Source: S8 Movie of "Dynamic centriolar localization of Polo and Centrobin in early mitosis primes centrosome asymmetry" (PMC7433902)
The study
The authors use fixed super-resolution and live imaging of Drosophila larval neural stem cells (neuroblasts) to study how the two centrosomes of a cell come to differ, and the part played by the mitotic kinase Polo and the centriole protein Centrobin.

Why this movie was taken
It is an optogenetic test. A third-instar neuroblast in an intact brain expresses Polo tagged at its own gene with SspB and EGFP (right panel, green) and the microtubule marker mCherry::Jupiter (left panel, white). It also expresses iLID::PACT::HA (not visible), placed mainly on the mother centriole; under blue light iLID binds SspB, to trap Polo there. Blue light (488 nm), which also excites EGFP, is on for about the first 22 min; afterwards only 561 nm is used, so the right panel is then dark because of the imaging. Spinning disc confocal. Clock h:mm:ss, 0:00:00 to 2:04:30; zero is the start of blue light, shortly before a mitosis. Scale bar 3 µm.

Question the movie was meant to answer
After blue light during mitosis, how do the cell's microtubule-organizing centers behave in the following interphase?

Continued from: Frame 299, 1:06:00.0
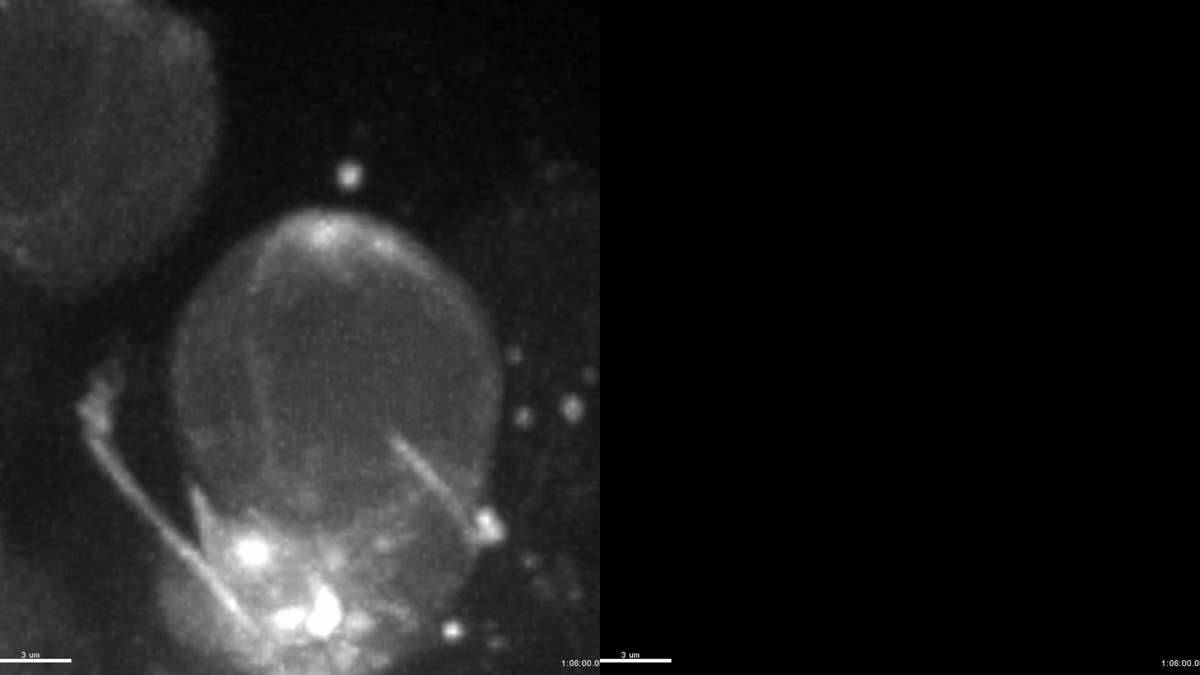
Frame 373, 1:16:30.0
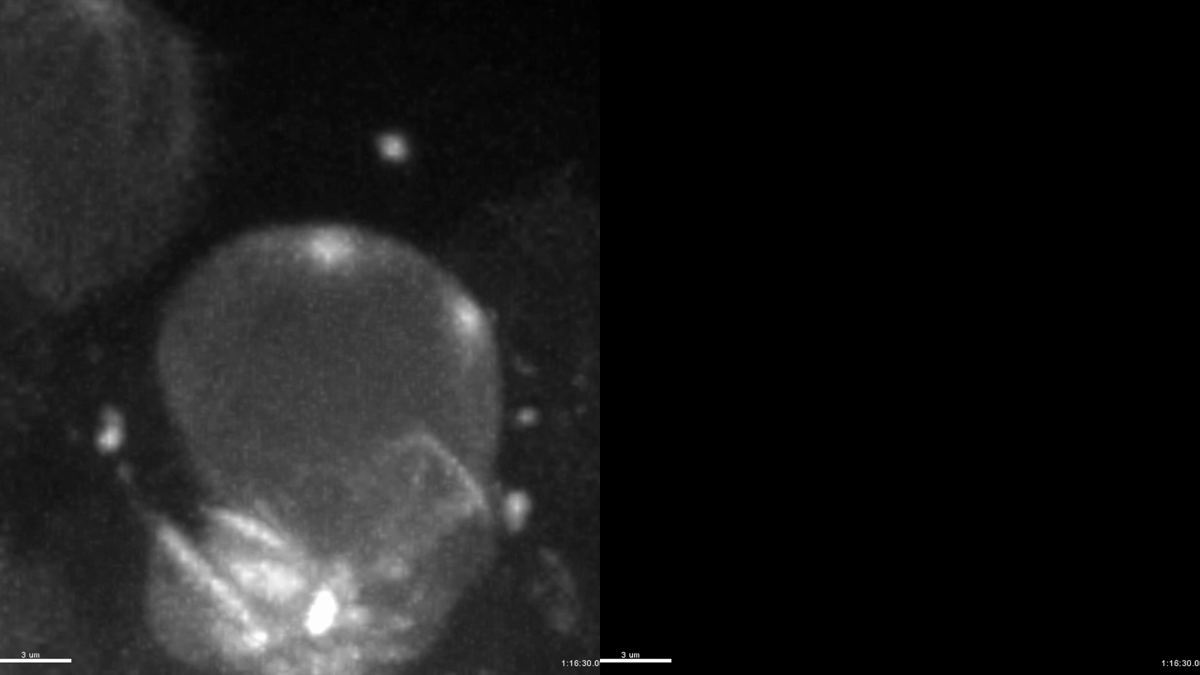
The neuroblast separates its two apical MTOCs along the cortex, which strengthens the case that both are centrosomes. The stronger focus stays near the apex while the other slides down one flank without a break, opening the gap from about 3 to nearly 6 µm by 1:10:30. The gap then holds for about 4 min. Such coherent travel argues against a mere local microtubule bundle; motors such as dynein or kinesins pulling or pushing on the two asters could drive it.

The travelling focus does not stay equally active. Its Jupiter signal, almost level with its partner's at 1:03, falls to about a third of it above the cortex between 1:08 and 1:13:30, then recovers from 1:14:15 and matches it by 1:16:30. It may have lost some pericentriolar material or microtubules as it left the apex, or moved partly out of focus; it was weak, but never lost. Its recent brightening could be early mitotic maturation, although no spindle is forming. In wild type the mother centrosome travels silently, so even a weak moving aster is unusual, as expected if trapped Polo preserved part of its material. The authors' arrows mark both foci, but Jupiter alone cannot say which is mother.

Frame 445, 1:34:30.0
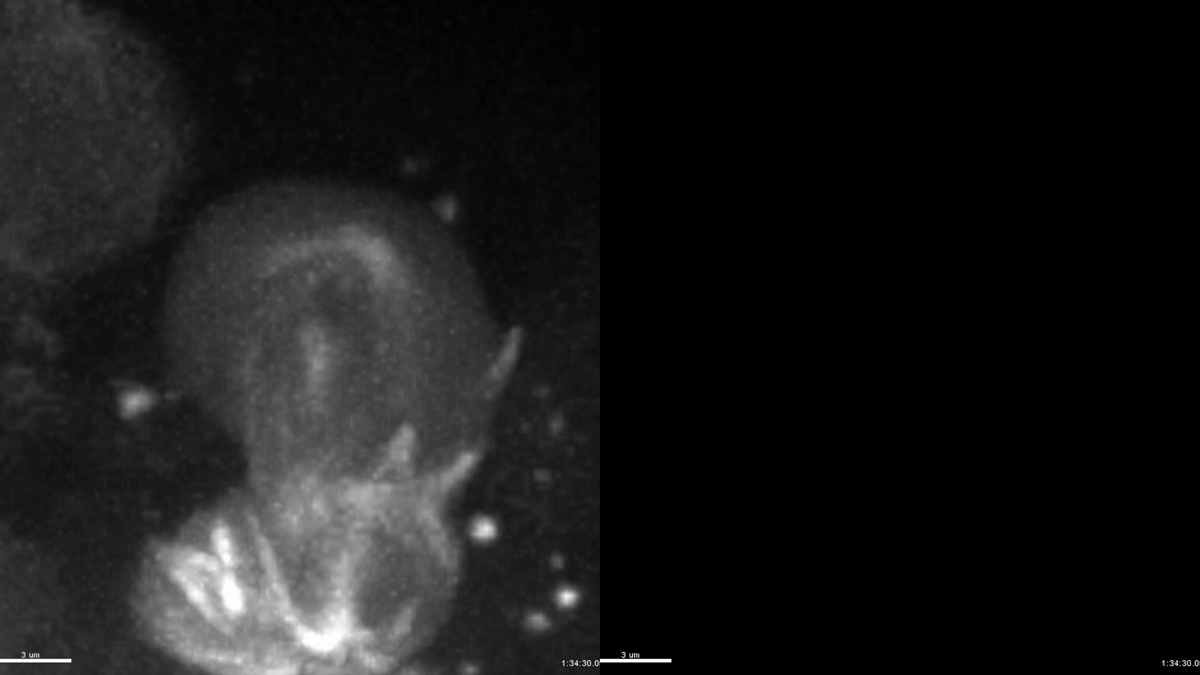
The neuroblast takes its two MTOCs into a new mitosis, about 75 min after the last anaphase. The second aster outshines the first by about 1:18 and slides down the flank until they lie about 9 µm apart. Between 1:21 and 1:25:30 it crosses into the basal half, swinging the line between the asters by about 75° to near the apical-basal axis, probably pulled by cortical dynein. A large swing also follows late splitting in the study's cell with Polo tethered by a nanobody. Jupiter enters the nuclear region from about 1:24, spindle fibres join the asters by 1:26:15 and a spindle about 12 µm long stands by 1:27:45, so the nuclear envelope probably opened around 1:24-1:25:30. Anaphase begins at about 1:32-1:33. By 1:34:30 the apical aster arches over a Jupiter-poor region, probably chromosomes, above a thin central bundle, and the basal side narrows: late anaphase.

The latest brightening began about 10 min before envelope opening, so it was probably mitotic maturation, which led opening by about 7-8 min in the previous cycle. The second MTOC, however, was already distinct about 20 min before, beside the apical one. That supports activity kept or regained in interphase, though this one cell has no matched control here. The spindle lies within about 15° of the previous one, and asymmetric division apparently survives.

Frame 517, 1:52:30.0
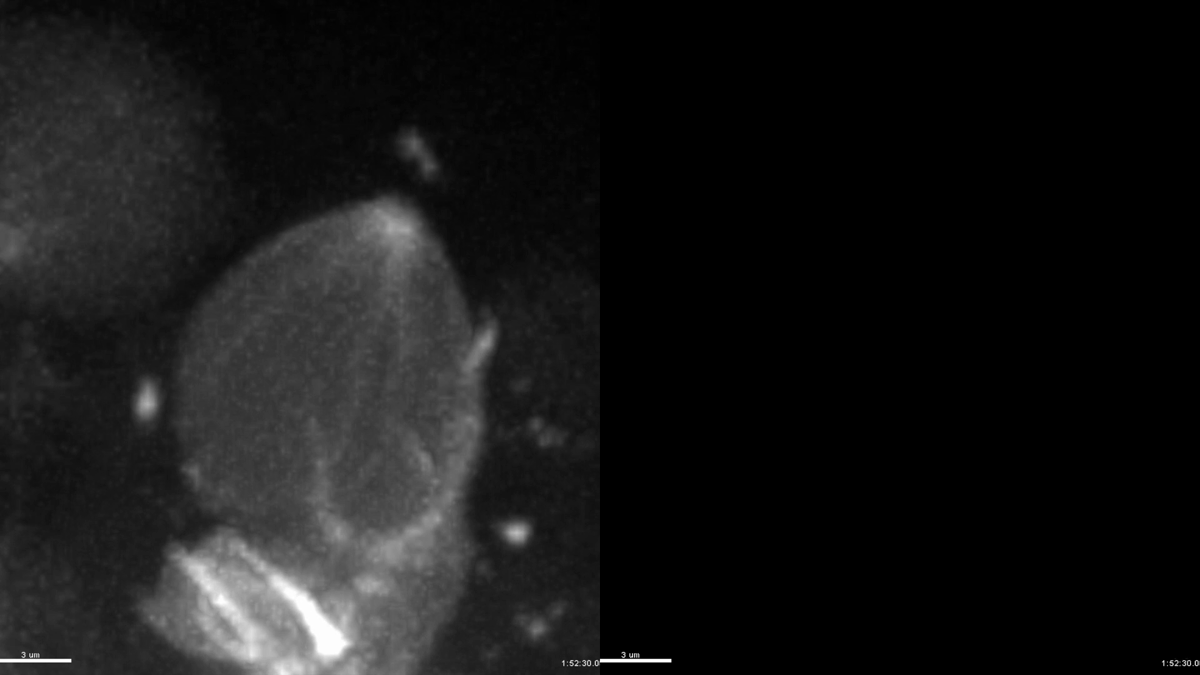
The neuroblast leaves its second mitosis, cuts off another basal daughter and rebuilds an interphase array from one resolvable apical MTOC. The central spindle gathers into a bundle running obliquely through the narrowing neck at 1:36-1:38:15, then thins; a faint basal line left there could be its remnant. Meanwhile the arched aster gathers by 1:37:30 into a bright focus with arms draped over a Jupiter-poor region, probably the reforming nucleus. By 1:40:30 the focus reaches the cortex and a long bundle runs basally, probably along the nuclear surface. The cell then tapers toward this MTOC, off to one side of its former apex, and the long bundle fades by 1:52:30 while the apical cap persists, much as after the first division.

This mitosis ran without blue light, so the Polo trap should have been open and the mother centriole free to shed Polo. The single cap fits that, but cannot prove it: after the trapped mitosis, a second MTOC resolved only about 45 min after anaphase, and this cell is about 20 min past that point. The other basal spikes and rounded Jupiter outline probably belong to overlapping progeny, perhaps the newest daughter, rather than a second MTOC.

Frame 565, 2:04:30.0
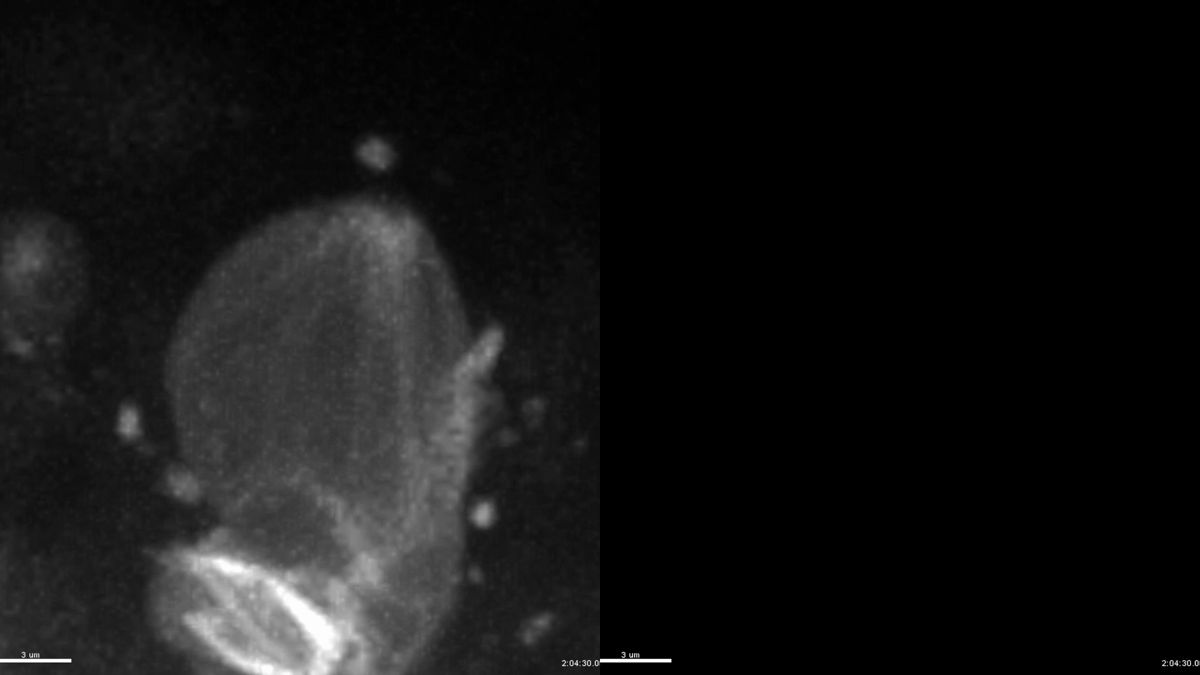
The neuroblast stays in interphase with one resolvable apical MTOC, which still organises microtubules along its length. From about 1:56 to 2:02 several Jupiter-marked bundles fan basally from the apex, probably over the nuclear surface. By 2:04:30 the focus has loosened into a patch 2-3 µm wide and the apex is rounder. This resembles the first cycle's cap, though a focus shift may contribute.

No second MTOC leaves the cap. The movie ends about 30 min after this anaphase, whereas the second one resolved about 45 min after the light-treated anaphase, so loss of the trap's effect remains untested. The main evidence is still the earlier pair of interphase MTOCs, consistent with Polo retained on the mother keeping it active.

The basal Jupiter outline gives way to another beside the progeny, supporting overlapping small cells rather than an MTOC. The large neighbour fades, leaving a small Jupiter-containing cell; it may have divided, but defocus could explain this.

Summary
A neuroblast renews itself by dividing asymmetrically. In wild type, the daughter centrosome keeps Polo and pericentriolar material and stays an active apical MTOC through interphase, while the mother centrosome sheds both and falls silent until mitosis. Here the cell begins with one apical aster and Polo focus (0:00). A second, basal aster matures from about 3 min. Polo enters the nuclear region as spindle assembly begins (10-12 min) and marks probable kinetochores, in a row at 15:00. Anaphase follows by about 19:30, and a small basal daughter is being cut off by 21:45. Blue light then ends. The apical aster climbs to the cortex by about 30 min, spreads into a cap over the nuclear region, and remains a single resolvable MTOC region for about half an hour. At about 1:02-1:03 it resolves into two foci, which move nearly 6 µm apart by 1:10:30. The travelling one dims on the way and recovers by 1:16:30. Both become the poles of a second spindle (1:27:45), with late anaphase at 1:34:30. The cell cuts off another daughter and keeps one resolvable apical MTOC to the end (2:04:30).

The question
The movie answers this partly. After blue light during mitosis, the neuroblast showed two microtubule-bearing MTOCs in the following interphase, not one active and one silent. They emerged from a shared apical cap, almost equally bright, about 20 min before the nuclear envelope probably opened. Before the light, this same cell's second MTOC appeared on the basal side only 7-8 min before opening, and the study's wild-type cells behave similarly. This fits trapped Polo keeping the mother centrosome active. However, its activity was not constant, and the final brightening, from about 10 min before opening, is probably ordinary maturation. Trapping was never directly visible, because both centrioles lay within one apical Polo spot and Polo was not imaged afterwards. Jupiter cannot identify the mother, early maturation remains possible, and this is one cell without a matched no-light or no-iLID control.

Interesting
1. The two MTOCs stay together for about 45 min after anaphase, then separate within about 10 min, and the one that leaves the apex temporarily weakens. Retained pericentriolar material could tether both to the apical cortex, and its partial loss could release one for motors to move. Confidence is moderate for the timing, low for the cause, since focus could explain the dimming. Test: follow labelled mother and daughter centrioles and Cnn, with and without light, and inhibit Polo in interphase.

2. The cell tapers toward its apical MTOC after both divisions, and rounds later in the first interphase. A wild-type neuroblast in the study tapers similarly, so the light trap is not needed. Microtubules or dynein might pull on the cortex, or a neighbour's contact might shape it. The shape change is clear; its cause is a guess. Test: depolymerise microtubules after telophase, or ablate the MTOC, with the membrane labelled.

3. The second spindle still lies within about 15° of the previous axis although two MTOCs shared the apical side, because the pair swings by about 75° just before the spindle forms. One focus staying apical, or intact cortical polarity, could guide this. Confidence is moderate in one cell. Test: measure axis change over successive divisions with aPKC or Pins labelled, against controls.

